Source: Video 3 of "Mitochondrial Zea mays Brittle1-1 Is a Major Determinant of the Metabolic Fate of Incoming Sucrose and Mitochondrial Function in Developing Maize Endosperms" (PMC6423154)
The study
The authors ask what the carrier protein ZmBT1-1, reported in both plastids and mitochondria, does in mitochondria. They make maize plants expressing versions of it designed to go to mitochondria only, and examine metabolism, proteins and cell ultrastructure.

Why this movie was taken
It is the reference for two companion movies of GFP-tagged ZmBT1-1 versions. Leaves of transgenic maize (HiII background) express GFP fused to MitTPr, a mitochondria-targeting pre-sequence from the F1-ATPase gamma-subunit, under the Ubi-1 promoter. Single-panel confocal view, 488 nm excitation: green is GFP (515/30 filter); red is emission above 650 nm. The paper does not say what the red reports; in leaves it is usually chlorophyll autofluorescence. 30 frames, 512 by 512 pixels; frame interval and scale are not given.

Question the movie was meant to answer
What are the distribution, size, shape and motility of the GFP signal in leaves expressing this marker?

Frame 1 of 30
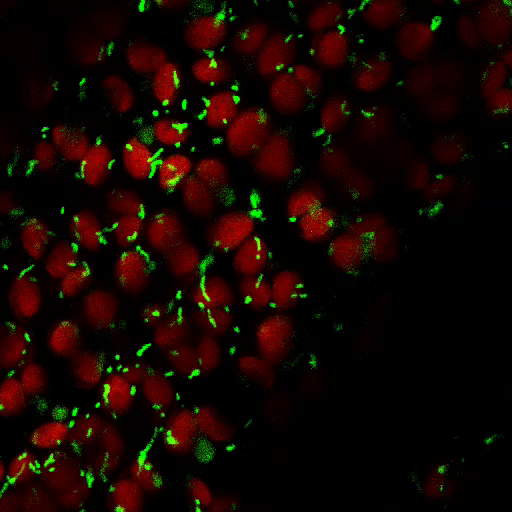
These are maize leaf cells, probably mesophyll, whose mitochondria carry GFP delivered by the F1-ATPase gamma-subunit pre-sequence. In plant cells such a pre-sequence is recognised at the mitochondrial surface, threaded through the import channels and usually clipped off, leaving the GFP in the matrix. The signal should therefore outline each mitochondrion's interior. The large ovals emitting above 650 nm are almost certainly chloroplasts seen by their chlorophyll.

In other plant cells, myosin XI motors carry mitochondria along actin, while fission and fusion set their length. Mitochondria also often stay beside chloroplasts. In C3 leaves this is linked to photorespiration, but C4 grasses such as sorghum concentrate most photorespiratory gene expression in the bundle sheath [PMC4867894], so that benefit may not apply in maize mesophyll. The movie will show how this marked population is shaped and moves, a baseline for the ZmBT1-1 fusions.

At this moment the mitochondria are mostly separate dots and short rods, typically about a quarter of a chloroplast's length, with a few long, bent threads and some clumps. Many sit against chloroplasts or in the gaps between them. GFP does not fill the chloroplasts, which argues against substantial import there; the overlaps probably reflect mitochondria pressed over their surfaces. Several fainter, rounded GFP bodies are larger than the dots; they could be swollen or out-of-focus mitochondria, or another compartment. One frame cannot reveal motility.

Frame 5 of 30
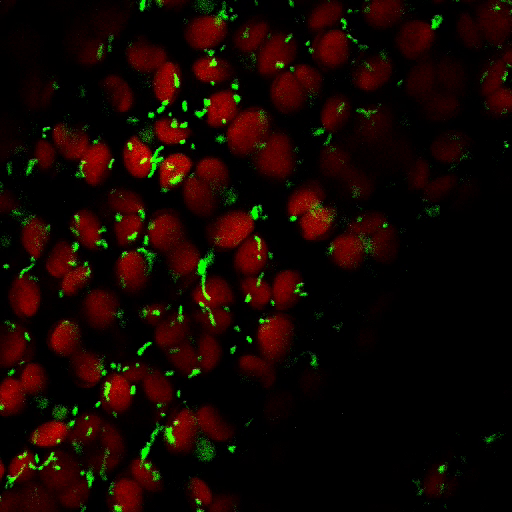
Individual mitochondria are now changing place and shape while the chloroplasts around them stay almost still, so the movement belongs to the mitochondria rather than to leaf drift or bulk streaming. Motility is uneven. Many dots and rods hold their position against a chloroplast, and the crossed pair of rods between two chloroplasts persists, while a rod reaching between two neighbouring chloroplasts is gone by the next frame. Around one chloroplast near the upper edge, several small mitochondria have newly lined up in a chain.

Two kinds of motion could be mixed here. In Arabidopsis mesophyll, long directional runs need actin, whereas mitochondria associated with chloroplasts mostly wiggle over short distances without strictly needing it [PMC7935954]. Neither actin nor motors are labelled, so the small local shifts cannot be credited to motors. Shape is labile too: the mitochondrial signal capping one chloroplast becomes an arc and then loosens, and a long thread's upper end thickens while its tail persists. Bending, clustering or tilting out of the optical plane could do this without fission or fusion.

The faint round bodies stay put and keep their size, which makes passing out-of-focus mitochondria less likely.

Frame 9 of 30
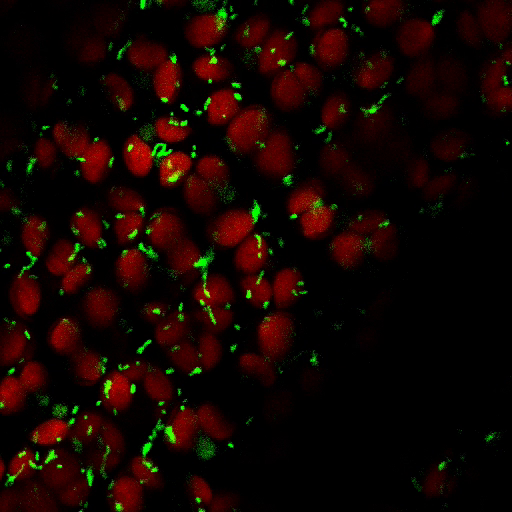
The mitochondria keep alternating between holding position and moving, and individual ones now bend sharply. The crossed rods between two neighbouring chloroplasts, stable until recently, rearrange stepwise: one end curls into a hook, the rods come to lie side by side with a dimmer line between them, and then their signals meet in a small loop with a side arm. That line makes it likely that two overlapping mitochondria are involved. The loop stays in the same gap, so this looks like local remodelling rather than transport. Uneven pulling by motors on partly anchored mitochondria could bend them; whether their ends fused or merely overlap is unresolved. As the rods draw up, another faint round body shows beneath them, probably uncovered rather than newly formed.

Elsewhere, a rod that had stayed on the flank of a chloroplast apparently slides to that chloroplast's upper tip within the last two frames, a pause followed by a run. Another branched patch and a nearby rod line up in an oblique row, as expected if mitochondria share an actin track, though none is labelled. Long threads lying over chloroplasts barely move, and the chloroplasts themselves hold still, so motility is decided mitochondrion by mitochondrion. The other faint round bodies also remain in place.

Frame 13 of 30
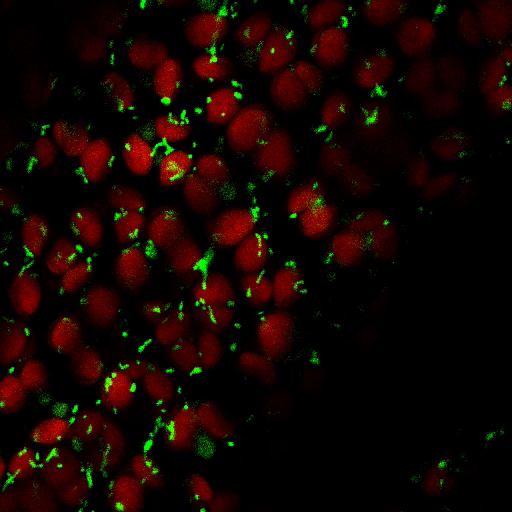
The mitochondria keep regrouping locally, gathering in some places and spreading out in others. The loop made by the two rods opens into an arch within two frames, then holds a three-armed shape whose ends reach toward three neighbouring chloroplasts. Such quick opening makes it more likely that the loop was overlapping or bent arms than a fused ring, though fission could also open one. Arms pulled or held at separate sites would give this shape; contact with the chloroplasts is only suggested.

A clump at one chloroplast's tip loosens into a file of separate dots, so it was probably several mitochondria packed together. Conversely, the oblique row noted earlier draws into two compact clusters, and a line of rods between chloroplasts becomes a clump by the last frame. The row was therefore transient; if actin guided it, mitochondria must leave or reverse along such tracks readily. Nearby chloroplasts and the faint round bodies hold still throughout, again arguing against bulk flow.

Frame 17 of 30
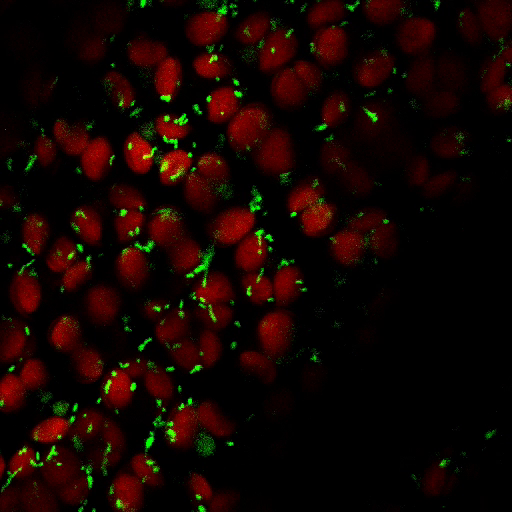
The three-armed shape now comes apart. Its arch holds, flattens into a zigzag as if drawn out sideways, and by the last frame is two pieces with a clear gap: one reaches onto the left-hand chloroplast, the other stays beneath the upper one. Each piece is about as long as one of the two crossed rods seen at the start, roughly 0.6 of a chloroplast length, and together they cover the same area as the zigzag did. Little can therefore have slipped out of the optical plane, and the parting of two mitochondria that had overlapped is the simpler reading. Fission remains possible, since in plants dynamin-related proteins cut mitochondria, and a transient fusion could have joined the rods before a split; a matrix marker alone cannot distinguish these.

The bright wedge atop the long thread, steady until the last step, thins and sends out an oblique rod. The thickening noted earlier was therefore probably mitochondria stacked together rather than one swelling. A compact patch beside another chloroplast likewise opens into short branches. One long rod appears in a gap for a single frame, suggesting some mitochondria outrun the sampling, while the chloroplasts and faint round bodies barely move.

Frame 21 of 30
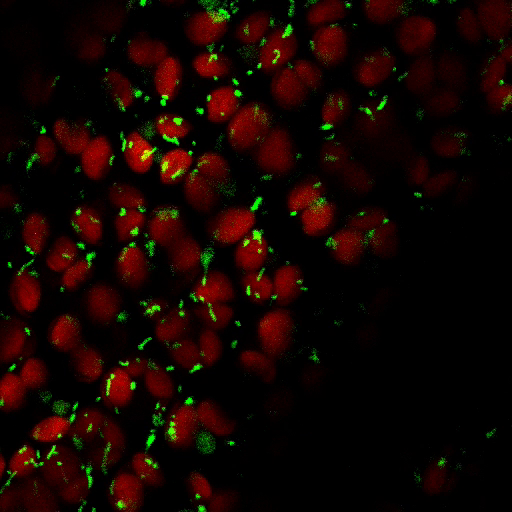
A short directional run now stands out against the local shuffling. The oblique rod that left the long thread is already detached, dimmer and farther along its own line one frame later. A rod at the end of that path, about one chloroplast length away, then joins mitochondria over a dim, out-of-focus chloroplast, where a clump forms. Probably this is the same mitochondrion, as an actin-guided run would predict, though the link rests on its path. What stays behind is a dim, grainy teardrop that keeps its tail. My stacking explanation therefore covers only the bright, transient part; the lasting teardrop resembles the faint round bodies and may be a swollen or deeper mitochondrion, or another GFP-containing compartment.

The two pieces left when the three-armed shape came apart behave independently, with a clear gap throughout. One straightens across the left-hand chloroplast, then thickens by about half with almost no loss of length, so another mitochondrion has probably joined it. The other bends into an L beneath the upper chloroplast, then draws in its free arm.

Elsewhere, mitochondria gather over an upper chloroplast that had carried one dot, and one ends up hooked. A loose clump at another chloroplast's tip condenses into a rod, while a compact mass farther right resolves into separate rods.

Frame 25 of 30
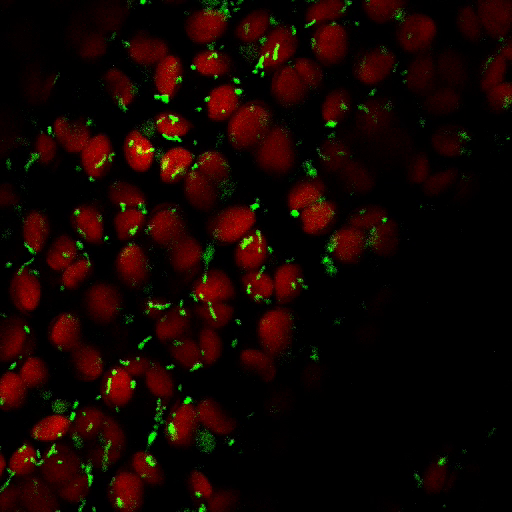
Mitochondria keep shifting between neighbouring sites, clustering only briefly before separating. Over one upper chloroplast, the hooked mitochondrion is joined by others in a bright, branched mass that soon splits into a straight rod and a group of short pieces. Rods leave the flank of another chloroplast as a rod appears across the adjacent one, possibly the same mitochondria, though the sampling cannot trace their path. Over the dim, out-of-focus chloroplast, the clump that had just formed changes outline from frame to frame and then spreads into a short row, as expected along a shared track.

The two pieces of the former three-armed shape stay apart and nearly in place. The one beneath the upper chloroplast bends into a V and flattens again, so shape can change without net travel, probably while partly anchored.

The teardrop narrows slightly but persists, and the faint round bodies stay put with steady size, unlike the surrounding mitochondria. They could be immobile swollen mitochondria or another compartment; this marker alone cannot decide.

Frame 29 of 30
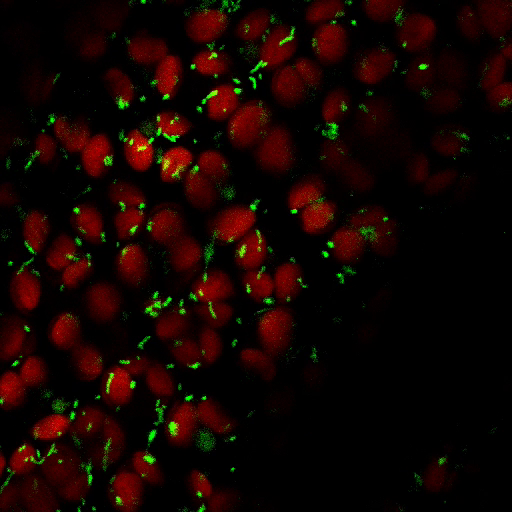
The mitochondria continue to join and part locally, and their apparent lengths remain unstable. Over the upper chloroplast, a straight rod and a second, kinked one line up end to end, but a narrow gap stays between them, and a frame later the lower one has moved off with other short pieces. The upper rod meanwhile meets a mitochondrion at the chloroplast's far edge and the two become one continuous, bent signal. The row over the dim chloroplast contracts into a clump, then scatters into several pieces. Some of these meetings are plainly alignment without joining. Others could be real: in onion epidermis, mitochondria fuse briefly and separate again, sharing their contents [PMC8196625]. Matrix GFP alone cannot tell such fusion from touching.

Of the two pieces from the former three-armed shape, the left-hand one shrinks to a wavy rod and is gone a frame later, probably leaving the focal plane, before a short rod appears there; identity across that gap is uncertain. The other stays beneath its chloroplast.

The chloroplasts, long thread and teardrop hardly move. The faint round bodies also stay close to their places; one looks compact again, but its outline has fluctuated this much before, so real condensation is not shown. Their identity remains unresolved.

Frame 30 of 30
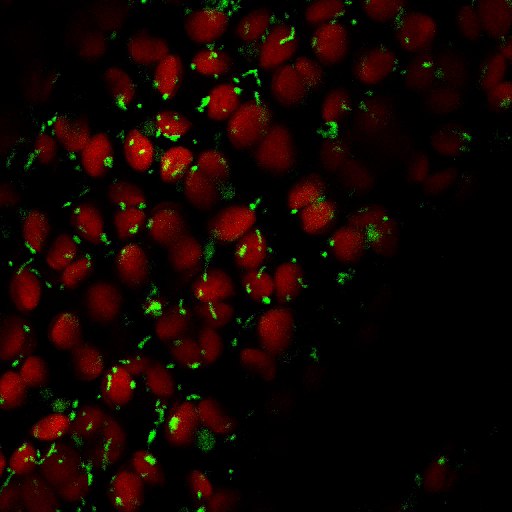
The mitochondria are still regrouping in the last interval, with no sign of settling. The pieces that had just scattered over the dim chloroplast gather again into a bright clump, so their dispersal was quickly reversible. Over the upper chloroplast, the rod stays joined to the mitochondrion at its edge as one bent signal, while the short pieces realign into an angled file in the gap below, perhaps along actin. Another rod leaves a chloroplast's face and bunches at its flank; a neighbouring chloroplast loses several from its edge but keeps two.

The chloroplasts, the teardrop and most faint round bodies stay in place.

As a baseline, GFP marks mainly small dots and rods about a quarter of a chloroplast long, with fewer threads and transient clumps. In a typical single interval only about one in twelve leaves its site, and about two fifths of the sites occupied at the start remain occupied almost throughout, so a mobile minority moves among a largely settled population. GFP at unmoving sites fades by about a fifth while chlorophyll stays steady, so gradual dimming is not loss of mitochondria. Speeds cannot be given without a frame interval and scale, and the round bodies remain unexplained. Comparisons with the ZmBT1-1 fusions should allow for this variability.

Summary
In these maize leaf cells, GFP carried by the F1-ATPase gamma-subunit pre-sequence marks mitochondria, mostly dots and short rods with some threads and clumps, among far larger chloroplasts. Most mitochondria hold their sites while a minority move, pause and regroup individually; chloroplasts only drift slightly together. Longer runs suit myosin-driven transport along actin, whereas short shifts beside chloroplasts may be the less actin-dependent wiggling described in Arabidopsis mesophyll [PMC7935954]; neither actin nor motors are labelled. Times are frame numbers, as no interval is given. By frame 5 some mitochondria had shifted while others held against chloroplasts. Around frame 9 two crossed rods between chloroplasts curled into a loop, which opened into a three-armed shape by frame 13 and parted by frame 17 into two pieces matching the original rods in length, so separation of overlapping mitochondria is likelier than fission. From frame 17 to 20 a rod left a bright cluster and probably ran about one chloroplast length to join a new clump. By frame 25 mitochondria had gathered over an upper chloroplast; two rods lined up end to end in frame 28 without closing the gap, and one moved off by frame 29. By frame 30 short pieces there formed a file in the gap below, and scattered mitochondria elsewhere had re-clumped. Regrouping never settled, while faint round GFP bodies mostly stayed put.

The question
The movie answers partly. Distribution is clear: the marked mitochondria lie throughout the in-focus tissue, often beside or over chloroplasts and in the gaps between them, without GFP filling chloroplasts (frames 1–30). Shape is fairly clear: dots and short rods dominate, with fewer bent threads and transient clumps (frames 1, 9, 25). Size is only relative: the typical mitochondrion is about a quarter of a chloroplast's length and the longest threads approach a full one, though clumping and focus blur individual limits. Motility is clearly present and uneven: per frame about 8% leave their site, and about 40% of the sites occupied in frame 1 stay occupied in at least nine frames out of ten. Gradual dimming is partly GFP fading. Speeds and absolute sizes cannot be given without interval and scale, and this movie alone cannot show how the ZmBT1-1 fusions differ.

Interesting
First, several faint round GFP bodies, roughly half a chloroplast across, persist and barely move. They could be swollen mitochondria, as in senescing grapevine leaves where mitochondria become enlarged, round and less motile [PMC4092070], or chlorophyll-poor plastids importing some GFP, which would matter for a supposedly mitochondria-only pre-sequence. Their presence is certain, their identity unknown; z-stacks with a mitochondrial dye and a plastid stroma marker would test it.

Second, some threads and rods lie on the same chloroplasts throughout while nearby mitochondria travel. This could reflect tethering; in Arabidopsis protoplasts mitochondria stayed on chloroplasts after actin was disrupted [PMC7935954]. Their persistence here is clear, tethering a guess. Disrupting actin in maize would show whether they stay attached, and electron microscopy could reveal contacts.

Third, mitochondria meet and part within one or a few frames. The crossed rods that parted by frame 17 and the aligned rods of frame 28 look like contact without joining, with moderate confidence, but brief fusion followed by fission is established in onion cells [PMC8196625] and may explain other meetings. Photoactivating matrix GFP in one mitochondrion would show whether contents mix, and a labelled dynamin-related protein could mark fission sites.

